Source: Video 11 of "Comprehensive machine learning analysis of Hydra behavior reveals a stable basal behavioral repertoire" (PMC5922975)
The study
The authors film freely moving Hydra polyps, extract motion and shape features from 5 s windows of video, and train classifiers (SVMs) on manual annotations to recognise seven basic behaviors: silent, elongation, tentacle swaying, body swaying, bending, contraction and feeding.

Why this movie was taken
It tests the trained classifiers on a new video of somersaulting, a form of locomotion that is not one of the seven classes. One Hydra vulgaris polyp (AEP strain) moves freely in a Petri dish under a widefield dissecting microscope. No treatment is stated for this clip. There is no fluorescent marker; light from the side makes the animal bright on a dark background. Single greyscale panel. The text at lower left is the classifier's output, not a human label; more than one label (up to three) can appear at once. The clock at upper left runs from 0.0 to 384.4 s. Recordings in the study were made at 5 Hz; playback speed is not stated, and there is no scale bar.

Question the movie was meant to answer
How do the body and tentacles move during a somersault, and which basic behavior labels does the classifier give at each moment?

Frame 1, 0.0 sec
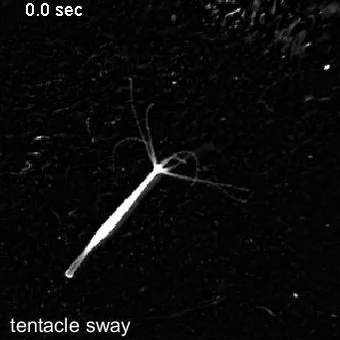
The animal is a Hydra polyp, a two-layered epithelial tube that uses its fluid-filled gut as a hydrostatic skeleton. From other work, ectodermal epitheliomuscular cells carry longitudinal muscle processes that shorten the column, while endodermal cells carry circular ones that narrow and lengthen it. A diffuse nerve net coordinates both layers. The basal disc sticks to the substrate with secreted adhesive, and the tentacles, armed with stinging cells, ring the mouth-bearing hypostome. In a somersault, the polyp typically bends over, grips the substrate with its tentacles, frees its foot and swings it to a new site. The test is how a classifier that knows only seven basic behaviors labels such a compound act.

At the start the polyp is extended and relaxed: its column is long, straight and slender, widest in the gastric region and tapering to a paler stalk, probably because the tissue there is thinner. The foot is presumably attached, though one frame cannot prove it. About six thin tentacles spread from the head, some straight and others looped, so their muscle tone differs from one to the next. The classifier calls this tentacle sway, which fits the spread arms, but the movement itself has yet to be seen. Nothing yet shows that a somersault has begun.

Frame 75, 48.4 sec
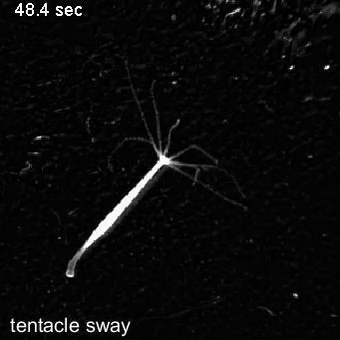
The polyp stays anchored and keeps moving its tentacles, with no sign yet of a somersault. The basal disc holds the same spot while the head shifts, which supports the earlier guess that the foot is attached. The tentacles now visibly extend, bend and change direction independently, so local contractions of their longitudinal muscle processes probably drive the sway. About seven can be counted, rather than six.

Around 24 s the head tips on a bent neck and one tentacle curls back toward the column, then the posture straightens by about 32 s. Unequal shortening on one side of the upper column could explain this. The classifier briefly adds "feeding", but no prey or sustained tentacle curling toward the mouth is evident, so the label probably reflects the resemblance of the posture.

The column ends slightly longer, roughly 7%, consistent with mild relaxation of longitudinal muscle, although tilting toward the image plane could contribute. The label remains tentacle sway.

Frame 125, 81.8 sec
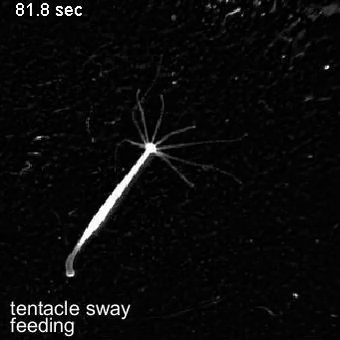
The polyp now sways its whole body about an anchored foot, alongside the continuing tentacle movements. The basal disc stays put while the column swings about 7° around it. The swing is unsteady, partly reversing near 65 s before resuming. The upper column stays straight and the bend sits in the stalk just above the disc, so unequal tone in the longitudinal muscle on opposite sides of the stalk probably steers it. Column length changes by only about 2%, so there is no general contraction.

Several tentacles bunch on one side near 65 s, then fan out again by 76 s, consistent with local muscle control. About eight can now be made out, so the earlier count of seven was probably low.

"Body sway" at 70 s fits the pivoting. "Feeding" recurs, alone at 60 s, yet no prey or tentacle carried to the mouth is visible, which strengthens the case for misclassification. The tentacles show no clear grip on the substrate, so a somersault has not visibly begun.

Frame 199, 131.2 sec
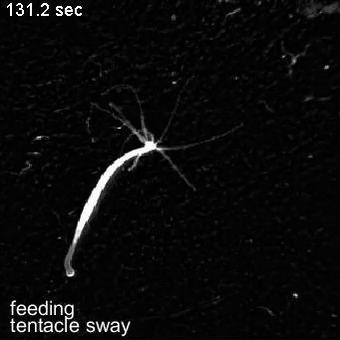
The polyp bends its upper column into a strong arc, the clearest candidate so far for the opening bend of a somersault. The bend forms quickly: the column is nearly straight at 123 s and arched by 131 s. A shallower bend around 98 s had relaxed by about 114 s, so this one could also reverse. Ectodermal longitudinal muscle probably shortens along the concave side while the opposite side yields. The path along the column grows by roughly 5%, so this is not a general contraction.

The curvature now lies below the head, whereas the earlier sway bent the stalk. The foot stays anchored, so the column bows between foot and head.

One outstretched tentacle gives a first hint of substrate grip. From about 93 to 113 s its tip stays in one place while the head moves away by about a tenth of the body length, stretching the tentacle by over a third. By 115 s the head swings back and the tip springs free and curls. By 129 s the tip is again close to its former spot. A tentacle merely resting on the dish would look similar, so this is suggestive only. Other tentacles sweep back, one beside the upper column.

The classifier adds "body sway" at 125-130 s as the arc forms, but not "bending", and ends with "feeding" and "tentacle sway". No prey is visible, so the swept-back tentacles may trigger "feeding".

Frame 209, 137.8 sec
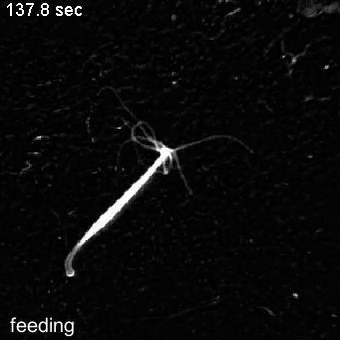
The polyp abruptly undoes its arc and throws its weight to the side the head was pointing, so the bend does not continue directly into a somersault. The curve eases only slightly until about 136.5 s. Then, within about 1 s, the column straightens and the head shifts by roughly an eighth of the body length. The foot stays anchored, and the sharpest bend is back in the stalk. The path along the column changes little, so a general contraction is unlikely. Probably muscle on the stalk's leaning side shortens while tone evens out above, perhaps helped by elastic recoil or release of a held tentacle elsewhere on the ring.

The outstretched tentacle whose tip held still earlier again keeps it almost in place throughout, and ends about a fifth shorter as the head approaches it. This is a second hint, not proof, of substrate grip. Other tentacles curl into loops beside the head. With no prey visible, these loops may explain the lone "feeding" label, which misses the body's swing.

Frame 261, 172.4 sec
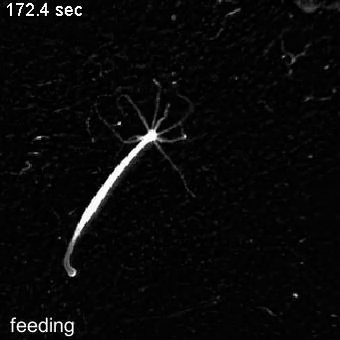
The polyp rocks its column between two opposite curves while the foot stays anchored. The column is nearly straight at 137.8 s, bows toward one side by about 144 s, toward the other by 149 s, and keeps alternating more weakly to 172 s. Longitudinal muscle probably shortens on opposite flanks in turn, while the path along the column grows by only about 7%. Meanwhile the head drifts back by roughly an eighth of body length, undoing much of the earlier swing.

The tentacle pointing away from the foot keeps its tip within about 3% of a body length throughout, lengthening by nearly half as the head retreats. This strengthens the case for tentacle grip, probably through adhesive stinging capsules, though the contact is not resolved. The longest tentacle curls back, and others shorten and fan out, so any hold is not shared by the whole ring.

The classifier gives "feeding" with "tentacle sway" only between about 145 and 155 s, missing the column bends; no prey is visible.

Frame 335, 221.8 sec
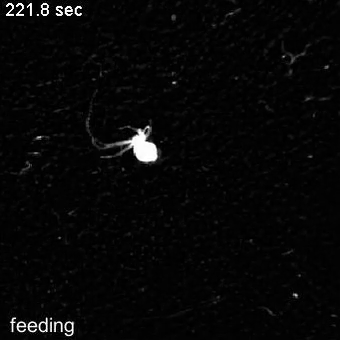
The polyp crosses into the somersault proper: it frees its foot and hauls the column toward its head. First the tentacle I suspected of gripping swings free at about 184.5 s, just as the column snaps from one curve to the opposite one. Stored tension may have pulled it off, but which came first is not resolved. The column then arches more strongly than before by 197 s and straightens by 199.8 s with the foot still in place. The basal disc leaves its site within the next second. In other work, muscle pull by the basal disc cells helps them detach (PMC5080974); here the release itself is not resolved.

The foot creeps about a fifth of a body length in 4 s, then speeds up. The column is about half as long at 205 s and roughly a fifth by 214 s, with the gastric region swelling as longitudinal muscle probably shortens all around and gut fluid widens the tube. Tipping out of the image plane could exaggerate the final shortening.

The head moves little while the foot travels to it, and tentacles lie splayed to opposite sides until 217 s, the best evidence yet that the head is anchored by tentacle grip. By 218 s those on one side fold in, so part of that hold is probably lost. Between 205 and 221.8 s the column pivots about 40° around the head, with the foot end still on the side it came from.

"Contraction" at 210-214 s fits but misses the fastest shortening; "feeding" does not fit.

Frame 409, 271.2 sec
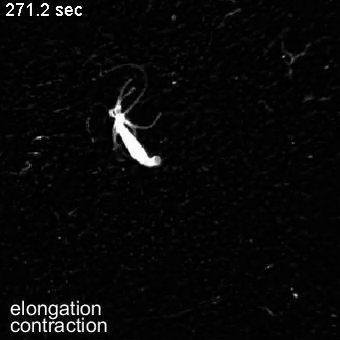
The polyp sets its foot down beside its head and shifts its anchorage back from head to foot. The foot end is lost from view behind the rounded body for about 8 s, then emerges by 230 s within a tenth of an extended body length of where it was last seen. It lies level with the head and to one side, not beyond it, so no swing over the head is visible. It moves only slightly afterwards and is essentially fixed from 254 s, so the basal disc has probably re-adhered, although the contact itself is not resolved.

From about 230 s the outstretched tentacles sweep round with the head within 2-3 s, so their grip is probably already weakening as the foot appears. The gastric mass swings to the far side of the head, and by 252 s the column forms a hairpin between foot and head. By 271 s the head swings widely about the new foothold, with the longest tentacle sweeping to the opposite side.

The column lengthens until about 252 s, shortens by roughly a fifth by 258 s, then lengthens again to about twice its compact 221.8 s length. Longitudinal muscle probably relaxes, contracts briefly and relaxes again, with endodermal circular muscle squeezing gut fluid along the tube. Untipping into the image plane probably accounts for part of the early gain.

"Bending" fits 230-239 s and "elongation" fits from 265 s. "Contraction" from 250 s fits the brief shortening but persists through the lengthening that follows, perhaps because the body is still compact.

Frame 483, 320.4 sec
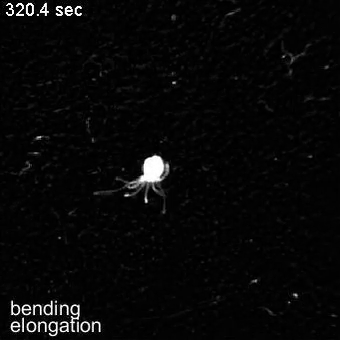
The polyp shortens four times in about 50 s on its new foothold, re-extending partly each time, and swings the head about 120° around the disc by 303.8 s. The foot end stays close to its landing site throughout, which strengthens the case for re-adhesion.

The column loses over a third of its length within 5 s, by 276 s, regains some by 282 s, then shrinks in steps to a little over 40% of its 271.2 s length by 295.8 s. It re-extends to about three quarters by 303.8 s, falls by about a third by 310 s, recovers briefly to 315 s and falls by about a third again by 320.4 s. The body rounds up as it shortens, consistent with longitudinal muscle contracting all around while gut fluid bulges the gastric wall; circular muscle probably aids the re-extension. Tilting toward the viewer may exaggerate the shortening. In other work, an ectodermal nerve circuit drives recurrent contraction bursts (PMC7452734), which could explain this series, though no neural activity is recorded here.

Most tentacles remain extended and splayed, so their muscle is controlled partly separately. The longest one sweeps around with the head, showing no lasting grip, and no second somersault is evident.

"Contraction" fits 285-295 s but not the lengthening to 303.8 s. "Elongation" fits 280-282 s and 310-315 s, but not the shortening that follows each. "Bending" at 320.4 s has no clear bend behind it.

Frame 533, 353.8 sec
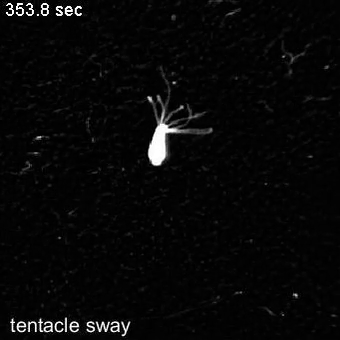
The polyp completes another contraction, this time drawing in its tentacles as well, then re-extends with its head facing nearly the opposite way. By 331.8 s the column is a ball ringed by stubs. Because the tentacles were splayed sideways at 325.8 s, foreshortening alone is unlikely to explain their loss of length, so tentacle and column longitudinal muscle probably contracted together, unlike in the earlier contraction. The column also seems to tip toward the viewer, which exaggerates its roundness.

From 337 s the tentacles lengthen first, then the head end emerges and narrows while the lower body stays swollen. Relaxing longitudinal muscle, with circular muscle squeezing the upper column, could produce this, leaving gut fluid pooled below. Column length reaches about 1.5 times its 320.4 s value.

The body swings over roughly the same site, so this looks like pivoting on the foot, although the disc is hidden; no second somersault is evident. "Elongation" misses the contraction at 331.8 s but fits 342–348 s; "tentacle sway" suits the spread, still-shifting tentacles.

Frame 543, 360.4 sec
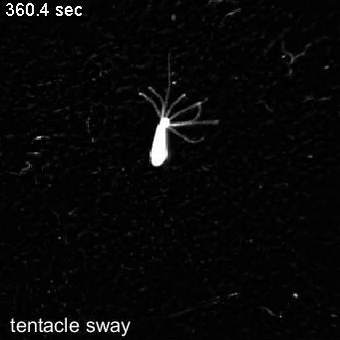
The polyp keeps recovering from its contraction, lengthening its column gradually while its tentacles extend and spread. The column gains about 20% between foot end and head, and a narrow neck now sets the head off from the body. Longitudinal muscle is probably still relaxing while circular muscle squeezes gut fluid toward the head. The lower body slims only slightly, so some fluid probably remains pooled there. The foot end stays put as the head advances, which supports anchorage on the foot, although the disc itself is still not resolved.

The longest tentacle straightens, and the two on the opposite flank lengthen and diverge. What looked like one thick sideways tentacle separates into two, one curling and the other straightening quickly after 359 s, so local muscle control continues. About eight tentacles are again visible, and none shows a clear grip.

"Tentacle sway" fits throughout. "Body sway" and "bending", added from 355 to 359 s, have little support: the column stays nearly straight and tilts only a couple of degrees.

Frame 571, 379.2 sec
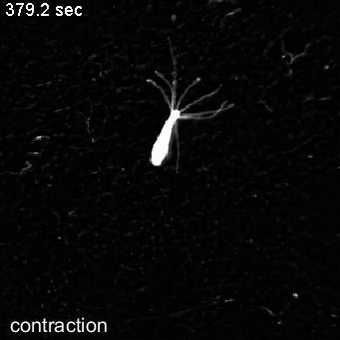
The polyp keeps re-extending slowly, adding about another 20% to its column while the head leans roughly 10° farther over a stationary foot end. The gain levels off after about 376 s. The fixed base again supports anchorage by the foot. The upper column draws out and narrows while the lower body stays the widest part, so longitudinal muscle is probably still relaxing as circular muscle moves gut fluid toward the head. Slightly higher tone along one flank could explain the lean; a small change of tilt toward the dish could add to the apparent lengthening.

The tentacles act separately. One uncurls, lengthens and sweeps about 60° back until it lies beside the column, while the neighbouring pair on the opposite side of the head closes and reopens twice. None visibly holds the substrate, and no second somersault has begun.

"Contraction", shown from 365 s, contradicts the lengthening. The classifier may be responding to the still stout body, as I suggested for the lengthening after 258 s; "tentacle sway" or "elongation" would fit better.

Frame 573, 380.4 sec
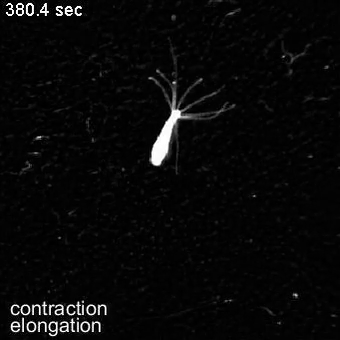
The polyp essentially holds its posture over these 1.2 s, with the foot end fixed and no measurable change in column length. The head creeps very slightly farther in the direction it was already leaning, and the tentacles on both sides of it shift the same way by a few percent of body length. That shared drift suggests the head is mostly carrying them, rather than each bending on its own. Muscle tone in the column is therefore probably close to steady, with the re-extension slow or paused. Nothing suggests a new contraction or a second somersault.

The classifier now adds "elongation" to "contraction", two opposite actions of the column. Because it judges 5 s windows, "elongation" probably reflects the slow lengthening of the preceding seconds, and it fits the recovery better. "Contraction" still has no visible shortening behind it, so the pair more likely shows the classifier's uncertainty about a stout, partly extended body than two muscle programmes running at once.

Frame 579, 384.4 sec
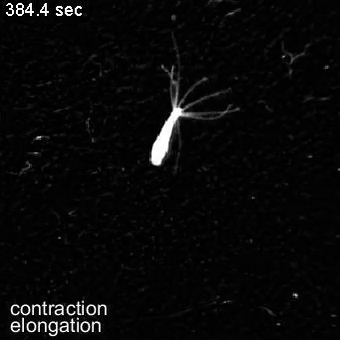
The polyp is still slowly re-extending on its foothold while its tentacles move separately. The head advances so that the column gains about 5% in 4 s, with the foot end fixed and almost no added lean, so the stillness at 380.4 s was at most a brief pause. Longitudinal muscle is probably still relaxing as circular muscle draws out the upper column; the lower body remains swollen, so the recovery is unfinished.

The pair of tentacles that closed and reopened earlier closes again. Their tips overlap by about 382 s and then appear to cross, one having swung roughly 30° toward the longest tentacle. The rest of the ring mostly drifts with the head, so local muscle shortening in these two arms probably drives the swing. Neither shows a grip.

"Elongation" fits, "contraction" still does not, and "tentacle sway" is missed. The movie ends with the polyp apparently anchored by its foot at the new site, with no second somersault.

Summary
Hydra moves by setting two muscle layers against a fluid-filled gut. From other work, ectodermal longitudinal processes shorten the column and endodermal circular ones lengthen it, under nerve-net control, while the basal disc and tentacles can each grip. Here the polyp swayed its tentacles, and then its body, on a fixed foot (0–82 s). It arched and straightened repeatedly (98–197 s), probably by shortening opposite flanks in turn. The column straightened by 199.8 s and the foot left its site within the next second. The foot first crept; then the column fell to about half by 205 s and a fifth by 214 s, drawing the foot to a nearly stationary head, probably held by tentacles. The foot emerged beside the head by 230 s, as the tentacles began to swing free, and was essentially fixed from 254 s. The polyp then contracted repeatedly (by 258, 276, 295.8, 310, 320.4 and 331.8 s), re-extending partly between, swung its head widely around the foothold, and lengthened slowly until 384.4 s. Tipping out of the image plane exaggerates some shortening.

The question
The movie answers this partly. The body sequence is clear: sway, arching, foot release, shortening toward the head, foot placement and re-extension (131.2, 200–230 and 254–271.2 s). The foot is hidden only from about 222 to 229 s and reappears close to where it vanished, level with the head and to one side, so no swing over the head is seen. Neither tentacle grip nor disc contact is resolved. The labels match only in part. "Tentacle sway" at the start, "body sway" at 70 s, "contraction" at 210–214 and 285–295 s, "bending" at 230–239 s and "elongation" from 265 s to 271 s fit. "Feeding" recurs without visible prey and covers the foot's release and fastest travel. The arches are never called "bending", and "contraction" persists during lengthening (258–264, 296–304 and 365–384.4 s).

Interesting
1. The foot landed about one extended body length away, close to where the head began (compare 0.0 and 271.2 s). Head anchorage may therefore set step length. The displacement is clear, the rule a guess from one step. In other work, foot-to-foot jump distance did not change with feeding state (PMC11449437). Measure step against body length in many animals.

2. The polyp arched and reversed several times before releasing its foot. One tentacle tip held still at 93–113 s and again from about 131 to 184 s, and each time came free as the head or column snapped to a new posture. The polyp may test grip before committing. I am moderately sure of the tip-holding, unsure of its purpose. Side-view filming on adhesive and non-adhesive surfaces, with nerve-net calcium imaging, would test this.

3. The column contracted with tentacles extended at 295.8 s, but both shortened by 331.8 s, and the tentacles re-extended first. Tentacle and column control may be separable. The difference is fairly clear, the circuitry speculative. The repeated shortenings resemble a contraction burst; simultaneous calcium imaging of nerve and muscle cells could test this, with non-locomoting controls to show whether these contractions belong to landing.

